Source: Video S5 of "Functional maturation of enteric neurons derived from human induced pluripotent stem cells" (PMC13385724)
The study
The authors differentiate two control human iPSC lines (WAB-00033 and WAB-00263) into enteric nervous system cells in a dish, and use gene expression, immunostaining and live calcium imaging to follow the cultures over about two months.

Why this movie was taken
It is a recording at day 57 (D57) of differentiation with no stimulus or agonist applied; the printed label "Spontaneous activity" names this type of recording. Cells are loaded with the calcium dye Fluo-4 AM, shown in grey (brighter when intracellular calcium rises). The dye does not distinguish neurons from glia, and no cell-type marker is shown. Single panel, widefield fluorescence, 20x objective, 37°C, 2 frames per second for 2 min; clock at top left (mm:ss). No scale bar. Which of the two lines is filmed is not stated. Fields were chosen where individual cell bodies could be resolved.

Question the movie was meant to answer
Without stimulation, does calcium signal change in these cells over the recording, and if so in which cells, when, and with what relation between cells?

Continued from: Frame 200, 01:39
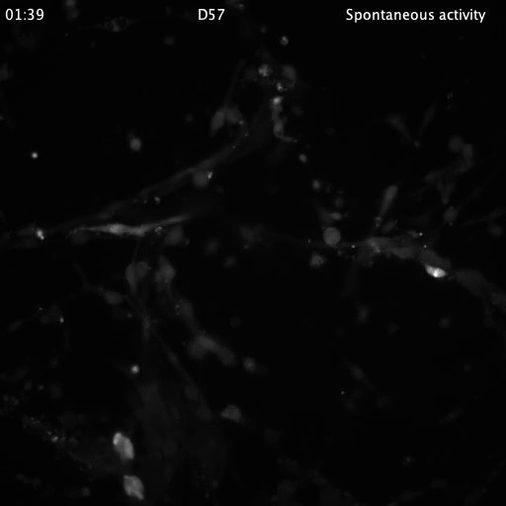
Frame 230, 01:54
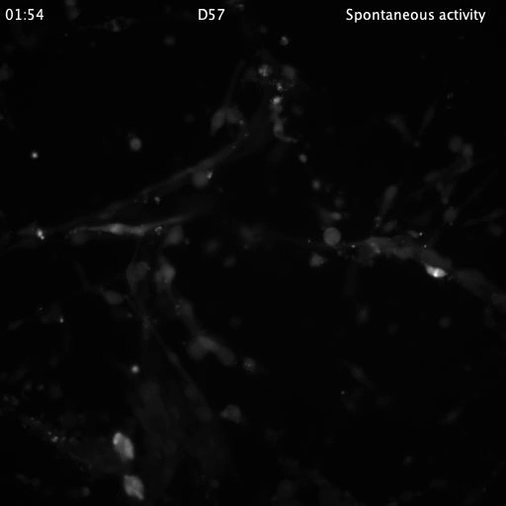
The network thins further. The lower descending process and its small soma, which have fired since the first second, give a last burst at 01:41 and then stay dim for the rest of this interval. The elongated soma fires at 01:40, 01:45 and 01:48 with its own descending process, less often than before.

The left spindle-shaped cell remains the most active. It bursts every 1.5–2 seconds until 01:48, then stays raised for more than three seconds with a second step up at 01:50, as if bursts had fused or one prolonged burst had followed. It then dims for about two seconds and fires again at 01:54. Such a pause after prolonged firing fits an activity-dependent brake, such as calcium-activated potassium current, but nothing here reports it.

The uppermost chain soma brightens abruptly but weakly at 01:54 and its chain partners do not join, so this is a single cell's event and not a chain burst.

The isolated pair has dimmed smoothly by roughly a tenth since the start. Bleaching or dye loss of that size cannot explain the silence, and the spindle-shaped cell's bursts are still large. Reduced excitability, weakened synaptic drive or light-induced stress in particular cells could, but the movie cannot separate them.

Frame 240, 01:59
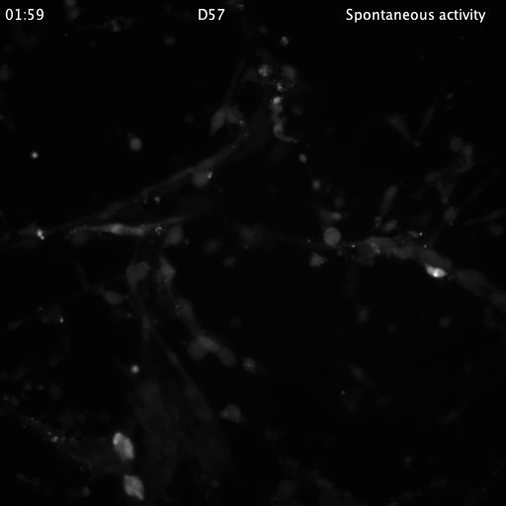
The left spindle-shaped cell is still bursting as the recording ends, but more slowly. It fires at 01:54, 01:56 and 01:59, about 2.5 seconds apart, and dims almost fully between bursts, whereas it fired every 1–1.5 seconds for most of the recording. So the quiet phase reflects both fewer participating cells and a slower rhythm in one that remains.

The elongated soma and its descending process light up together at 01:57, half a second after the spindle-shaped cell, and fade over about a second. The soma skips the spindle-shaped cell's next burst, so any link is not obligatory. The beaded structure brightens weakly at 01:56 with the strand silent. The uppermost chain soma is fading from its isolated rise.

The chain, the right-hand strand, the rounder soma with its branching partner and the lower descending process are all silent. The isolated pair never showed a transient, only slow dimming. Overall, the culture is spontaneously active through local, shifting groups rather than one global rhythm. Their calcium signals alone cannot establish synapses or cell identity.

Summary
In this culture, human iPSC-derived cells, probably mostly neurons but perhaps including contractile cells, generate calcium activity without a stimulus. Fast rises followed by a fade over a second or more fit bursts of firing with calcium entry and then clearance, although Fluo-4 cannot exclude release from stores. The chain of somata fired seven times, every 2–3 seconds, and then stopped after 00:15 for the rest of the recording. The right-hand strand alternated with it for those seven rounds, then went on alone, firing every 1.5–3.5 seconds until 00:55. Other cells kept their own rhythms: a thin process with a small soma fired about every two seconds, with pauses, until 01:41; the rounder soma and its branching partner fired 13 times together between 00:06 and 01:05; the elongated soma fired from 00:19 to the end. The left spindle-shaped cell burst about every 1–1.5 seconds for most of the recording and slowed to 2.5 seconds at the end. The network therefore worked as local groups with different rhythms and lifetimes, without one common pacemaker.

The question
Yes, calcium changes without stimulation, and the movie shows this clearly: the chain is bright at 00:00 and dim at 00:07, when the strand and the two somata beside the chain are bright. Many cells take part, but the isolated pair shows no transient, and the brightest cell beside the strand keeps its brightness while being displaced at each strand burst. Timing is answered to half a second throughout: groups drop out one after another, the chain first, then the strand, the rounder soma with its partner, and the thin process (00:15, 00:58, 01:05, 01:41). The relation between cells is answered partly. Within groups, cells repeatedly rise in one half-second step, so coupling or a shared input is likely there. Between groups it is not shown: the strand's delay after the chain drifted from about 1.5 to half a second, and the spindle-shaped cell fires so often that its overlap with the strand is hardly more than chance. Synapses, direction of influence and cell type remain unresolved.

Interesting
1. The chain and strand kept their alternating order for seven rounds while the delay between them shrank, and the strand then continued without the chain. Two independent rhythms with similar periods explain this best, though weak coupling is possible. The drift is well supported; the cause is not. Silencing one group optogenetically, or blocking nicotinic receptors or gap junctions, would test this.

2. The brightest cell is displaced, by almost a tenth of its length at first, when the strand fires, and is still once the strand stops. The movement is well supported; its cause is unknown. Strand cells could contract, as calcium makes mouse enteric neural crest cells do (PMC12876838), or smooth-muscle-like cells could lie among them. Because fetal enteric neurons also respond to mechanical force (PMC11363105), pulling might even spread activity. Myosin inhibition during imaging, then staining for smooth muscle actin and HuC/D, would distinguish these.

3. Groups fell silent one by one while others kept going, and the isolated pair dimmed by only about 12%, so bleaching alone is not the reason. Cells may have intrinsic burst mechanisms that run down at different times, or imaging light may suppress some of them. I am sure of the decline and unsure of its cause. Longer recordings at varied light doses, and patch clamp under synaptic blockers, would help.

